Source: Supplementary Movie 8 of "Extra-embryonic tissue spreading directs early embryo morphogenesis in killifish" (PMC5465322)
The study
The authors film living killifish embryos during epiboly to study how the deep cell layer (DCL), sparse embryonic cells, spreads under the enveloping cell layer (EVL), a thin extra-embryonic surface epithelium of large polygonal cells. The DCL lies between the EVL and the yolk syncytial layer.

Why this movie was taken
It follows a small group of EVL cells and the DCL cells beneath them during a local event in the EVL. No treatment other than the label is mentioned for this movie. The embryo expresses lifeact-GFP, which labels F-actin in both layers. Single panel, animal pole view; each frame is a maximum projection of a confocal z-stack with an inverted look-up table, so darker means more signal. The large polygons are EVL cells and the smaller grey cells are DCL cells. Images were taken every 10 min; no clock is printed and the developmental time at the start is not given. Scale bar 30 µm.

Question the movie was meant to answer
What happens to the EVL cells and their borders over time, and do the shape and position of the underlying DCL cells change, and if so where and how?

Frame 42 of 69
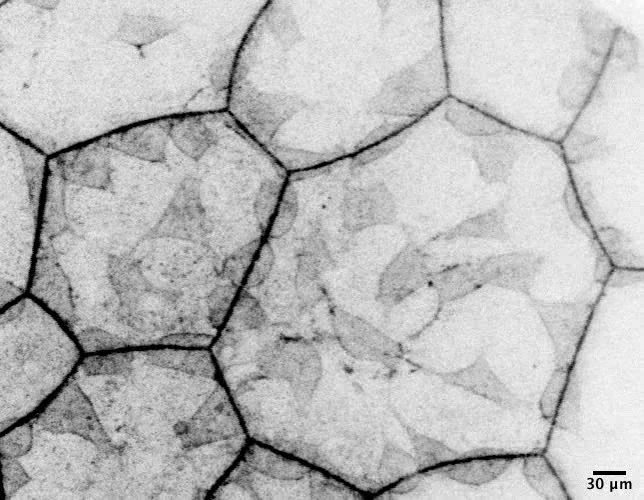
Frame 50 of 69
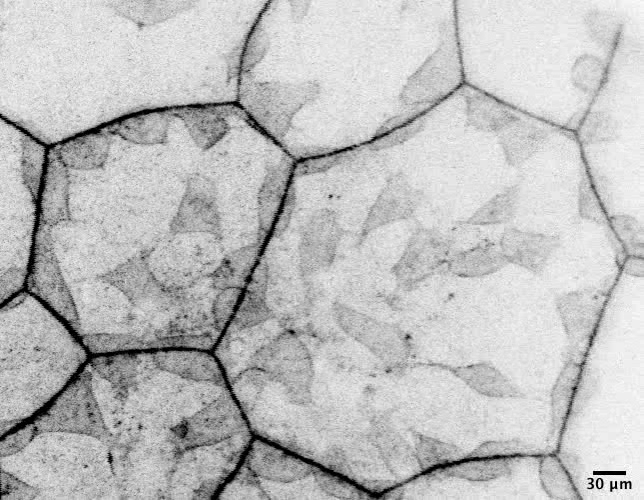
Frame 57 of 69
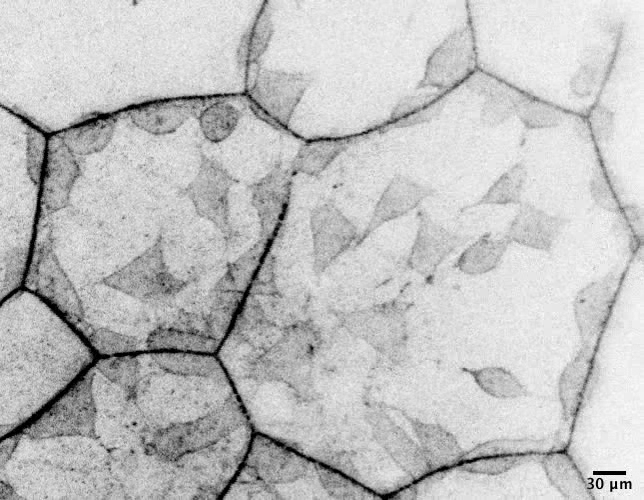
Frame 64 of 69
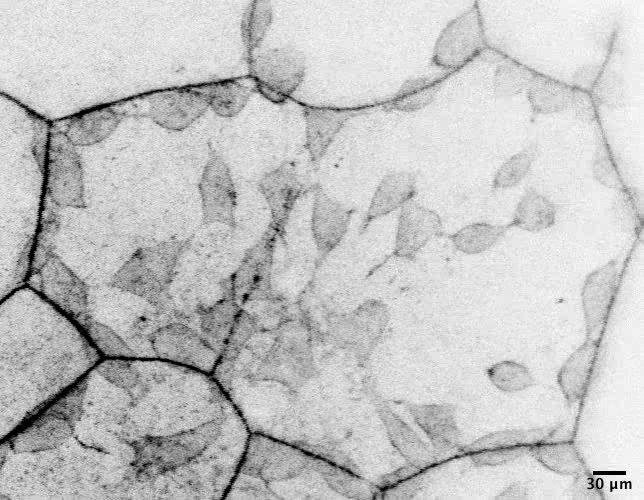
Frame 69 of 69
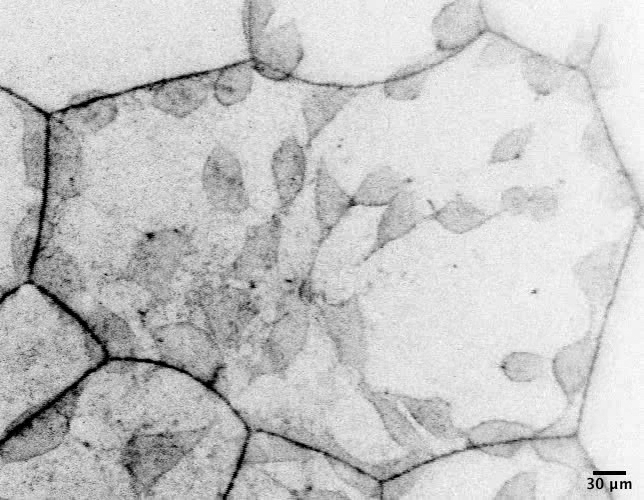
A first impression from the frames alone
The lost junction opens at one vertex and unzips toward the other. Frames: the belt parts from its upper three-way vertex by frame 53 while its lower end stays attached. The gap widens, then the remainder becomes beaded and fragments, leaving a short spur at the lower border. The perimeter stays continuous. Inference: a single initiation site followed by one-way disassembly fits a fusion pore or adhesion failure at a tricellular junction better than uniform actin loss. The late beading along the remaining length may be a second, less directional phase. Why the upper vertex fails first is unexplained, since the lower vertex was the one already shifting outward before the break.

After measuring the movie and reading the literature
Fusing cells' shared border opens end first
In the one event filmed, when two giant surface cells of a killifish embryo merge, the actin belt between them breaks first beside one corner, the break moves about halfway along, and the rest then crumbles into beads nearly all at once, leaving a short stub at the other corner.

What is missing comes first: this is one border in one embryo (1 of 1 event), filmed with an actin label only. Membrane fusion, adhesion and tension cannot be tested, and a search of three other movies gave no second event.

Two giant surface cells lose the border between them, and the first reader saw it open at one corner and unzip to the other. The opening is real. The belt is complete at frame 51 and parted beside its upper three-way corner at frames 52-53, with its lower end attached. Beads mark the gap, the remainder becomes beaded from frame 60, and a stub is left on the lower border by frames 66-69.

A kymograph narrows the claim. Onset of dimming reaches successive 20-px bins of the upper half at frames 55, 56, 58, 59 and 61, about 73 µm in an hour. The bins from 20 to 100 px then all dim at frames 62-63. Completion shows no significant order (p=0.24). So the upper half unzips in onset and the lower half fades nearly together, as the reader suspected for a second phase.

The corners give a separate measure. The upper border begins to flatten around frames 47-52, a little before the visible gap. The lower border straightens mainly after frame 58. A small lower shift before the break is present but partly returns. Neighbouring borders show no gap, although the upper-right one fades considerably.

The interpretation is partly supported. Uniform actin loss is excluded as the starting event. A fusion pore and a tricellular adhesion failure cannot be told apart, and the gap may not be the pore: in wounded fly epithelium, cytoplasm mixes before border breakdown in 11 of 11 cases, and worm work separates pore formation from junction displacement. I favour dismantling of the belt during or after unseen membrane fusion (inference). My attempt to time mixing failed, because the two cells differ too little in background.

The source paper reports the fusion and retracting vertices and plots only the shape of the deep cells; the order of border loss is not described in what I read. A syncytial EVL in annual killifish is stated elsewhere. A key worm paper on pore expansion could not be opened. What is left as new is a description of one event; which corner opens first may be chance.

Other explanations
1. A fusion pore opens at the upper vertex and its edge is the front (about 15%). For: end-first onset. Against: lifeact does not report membrane; border loss lags mixing in the fly; the lower half does not follow a front.
2. Adhesion or tricellular-junction failure under tension at the upper vertex (about 15%). For: upper bend starts falling slightly before the gap. Against: no hole is seen and the outline stays continuous; beads move away from, not toward, the lower vertex in the kymograph. Not excluded.
3. Uniform actin loss or bleaching (under 5% as the start). Against: at frame 54 the top fifth is at 67 from about 135 while the lower fifths are unchanged. For: the lower half after frame 61 does fade nearly uniformly, and the upper-right border fades.
4. Late regression of a failed division furrow (about 5%). For: failed cytokinesis occurs in these cells. Against: a complete belt between two polygons is present from frame 1 for over 8 h.
5. Focus or projection artefact (under 2%). Against: maximum projection, and lasting changes in corner shape.

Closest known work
Nearest: PMC13597085 (opened), Drosophila wound-induced epithelial fusion. Same: gradual loss of the shared border, then rounding of the merged outline, with mixing first. Differs: wounded fly tissue, adherens-junction markers; no start at a vertex in the passages read.
PMC4723337 (opened), C. elegans hypodermal fusion: cytoplasmic mixing, then displacement and disappearance of the junction as the aperture widens. Differs in tissue and marker.
PMC6842169 (opened): states that the annual killifish EVL constitutes a syncytium at the end of epiboly; no junction dynamics.
PMC1838987 (C. elegans fusion pore expansion): could not be opened, so the most relevant comparison is untested.
Left as new: only the description, in one killifish EVL event, of onset beside one vertex followed by near-simultaneous loss of the lower half.

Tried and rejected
Cytoplasmic mixing as a test of membrane fusion: background on the two sides of the belt differs by only a few grey levels and sits on an illumination or depth gradient, so no answer. Search for other fusions in Movie 1's segmentation: no true event. Visual search of Movie 10: none seen in sampled frames. One-way order through to completion: not supported (p=0.24). First automatic trace of the lower border took a wrong path in most frames before 57 and was replaced (a check versus 25).

